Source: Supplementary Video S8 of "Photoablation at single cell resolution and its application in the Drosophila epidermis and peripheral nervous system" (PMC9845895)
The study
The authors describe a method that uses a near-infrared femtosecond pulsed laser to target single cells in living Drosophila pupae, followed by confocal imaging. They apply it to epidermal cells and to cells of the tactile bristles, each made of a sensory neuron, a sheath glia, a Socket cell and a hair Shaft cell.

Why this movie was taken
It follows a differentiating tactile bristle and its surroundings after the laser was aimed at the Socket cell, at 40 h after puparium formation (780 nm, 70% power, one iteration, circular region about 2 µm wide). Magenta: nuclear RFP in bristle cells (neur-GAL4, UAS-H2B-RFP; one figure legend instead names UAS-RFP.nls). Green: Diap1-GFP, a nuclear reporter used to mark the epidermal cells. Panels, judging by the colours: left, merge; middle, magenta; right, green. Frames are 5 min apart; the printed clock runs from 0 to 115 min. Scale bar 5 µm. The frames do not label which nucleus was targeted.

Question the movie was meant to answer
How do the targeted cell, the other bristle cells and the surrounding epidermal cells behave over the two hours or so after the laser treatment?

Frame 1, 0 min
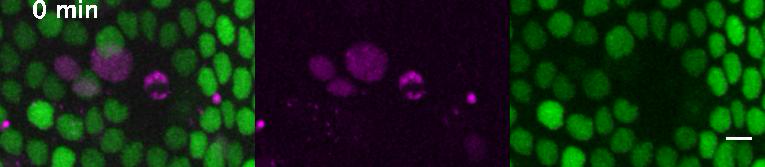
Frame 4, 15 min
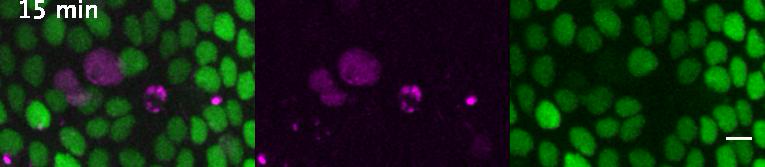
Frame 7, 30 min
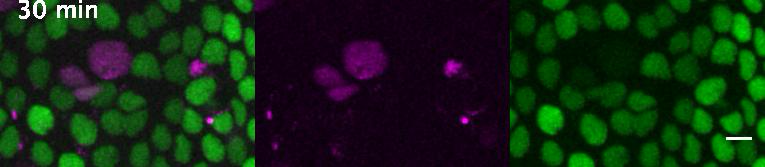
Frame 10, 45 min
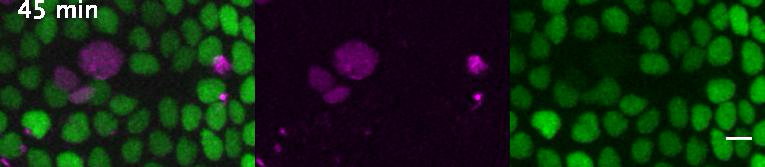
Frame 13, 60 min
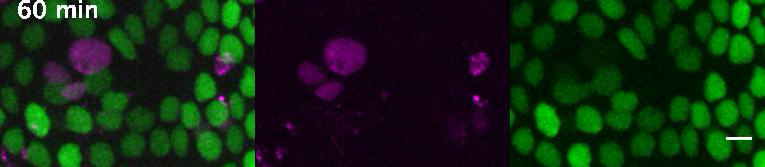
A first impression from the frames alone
The epidermis closes, reopens and closes again over about 95 min. Seen: the clearing narrows from about 12-13 µm to 5 µm by 25-30 min, widens to about 9 µm by 60-70 min, and narrows to about 5 µm again by 95 min, where it holds. The slight widening at 5 min precedes the first closure. Inference: loss of one cell may cause recoil, a first convergence that is not anchored, and then a durable repacking. Alternatively, a hidden cell body or phagocyte may enter the space and leave. A single monotonic wound-closure process does not explain it.

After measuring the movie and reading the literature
Nuclei close, part and re-close after cell ablation
In one movie of a fly pupa, the nuclei around a laser-killed bristle cell filled the empty space within 30 minutes, drew apart again by an hour and filled it again by about 95 minutes, but only nuclei were labelled, so whether the skin itself reopened is untested.

What is untested comes first. The movie labels nuclei only and is a maximum projection. The tests that would show reopening of the epidermis, namely junction imaging, z-stacks and a sham-treated bristle, cannot be run. The claim kept is narrow: in one clearing of one movie, nuclei close in, part and close in again.

The target is the Socket nucleus, identified from Video 7. The largest circle free of living nuclei falls from 12-13 um to 5.4 um at 30 min, rises to 9.4 um at 60 min and is at or below about 5-6 um from 90-95 min, at 3 of 3 thresholds. The rest of the field gave 4.7-6.3 um up to 85 min. A centroid-only measure shows the same dip and rise, but noisily. Counting the dying nucleus as an obstacle hides much of the first closure, though not the 60-min peak. The 5-min widening is within nuclear jitter.

During the reopening, 4 of 7 rim nuclei move outward by 1.6-5.1 um, 2 stay and 1 moves inward; the next ring does not take part. Nucleus 13 dominates. It enters the space beside the Shaft nucleus, withdraws, then leaves the Shaft after 70 min and refills the space with nucleus 29. Bristle movement accounts for only part of this, since the Shaft keeps receding while the gap closes for the second time. The best reading is local rearrangement of nuclei. A true local sheet movement would look alike in these data and stays possible, at about 17%.

Other movies give no full repeat: 0 of 1. Video 2 shrinks, grows (7.0 to 9.3 um) and closes without reaching background in between, and its measurement is weak. In Video 10, junctions around a different target look closed by about 15 min and stay closed, but only until 42 min.

The paper states that cells rearrange to seal the space. Fig. 6B prints a panel matching the open 65-min state but none from 25-30 min, so it reads as one closure. The nearest other paper, PMC10104782, shows neighbours taking over places after ablation beside a bristle. What remains new is the non-monotonic course, n=1.

One lead is weak. Nucleus 29 brightens by about 40% in Diap1-GFP as it moves in, recalling the aberrantly placed Diap1-GFP rise reported without a Socket. Nuclei 24 and 15 also brighten by nearly a fifth, so this is not specific.

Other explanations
1. Local reopening of the epidermal sheet after an unanchored convergence (about 17%). For: 4 of 7 rim nuclei move out together while the next ring does not. Against: 3 of 7 do not; in Video 10 junctions close and stay closed (0 of 1, different target, 42 min only). Not testable without membranes.
2. An unlabelled body (Shaft cytoplasm, extruding remnant, phagocyte) parts the nuclei (about 13%). For: Video 6 shows bristle cell bodies far larger than their nuclei; a small faint green object sits in the gap at 50 min only (8 um2). Against: the dying nucleus has gone right by 30 min and nothing labelled fills the gap at 60-70 min.
3. Recruitment of an epidermal partner (F-Cell) drives the second filling (about 6% as main cause). For: nucleus 29 brightens from about 80 to 117 in Diap1-GFP. Against: not unique, since nucleus 24 rises from 72 to 85, nucleus 15 from about 65 to 78, and border track 45 from 90 to 123; fate unseen; it does not explain the reopening.
4. Focus, drift or segmentation artefact (about 4%). Against: three thresholds, local controls, stable brightness. For: the centroid measure is noisy.

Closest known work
Nearest: PMC9845895 (opened), the source: reports sealing after Socket ablation. Left as new: the non-monotonic course of the nuclear gap, n=1.
PMC10104782 (opened): same laboratory and method; after F-Cell ablation a neighbour takes over its position and raises Diap1-GFP; without the Socket, Diap1-GFP can still rise in an aberrantly placed cell. Differs: no gap kinetics or reopening in the passages read; its Extended Data Fig. 4c was not viewed.
PMC11449448 (opened, keyword passages): pupal wing wounds, cells migrate, elongate, then spread; no reopening in those passages.
PMC13597085 and PMC9233712 (abstracts only): wound syncytia; extrusion of dying notum cells; no reopening stated.

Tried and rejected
Counting the dying nucleus as an obstacle hides much of the first closure; both versions are given. Field drift: median step 0.1-0.8 um, and the distances are between nuclei. Bleaching or focus: brightness is steady. Recoil at 5 min: unproven. Bristle movement as sole cause: rejected, because the Shaft keeps moving away during the second closure. A single wandering nucleus as sole cause: rejected, because 4 of 7 rim nuclei move out. Late loss or diving of a nucleus: not needed, though the 50-min object is unexplained and tracks miss some frames. Of the literature searches made, none of the results shown described close-reopen-close after single-cell ablation; the search covers titles and abstracts of open papers only.

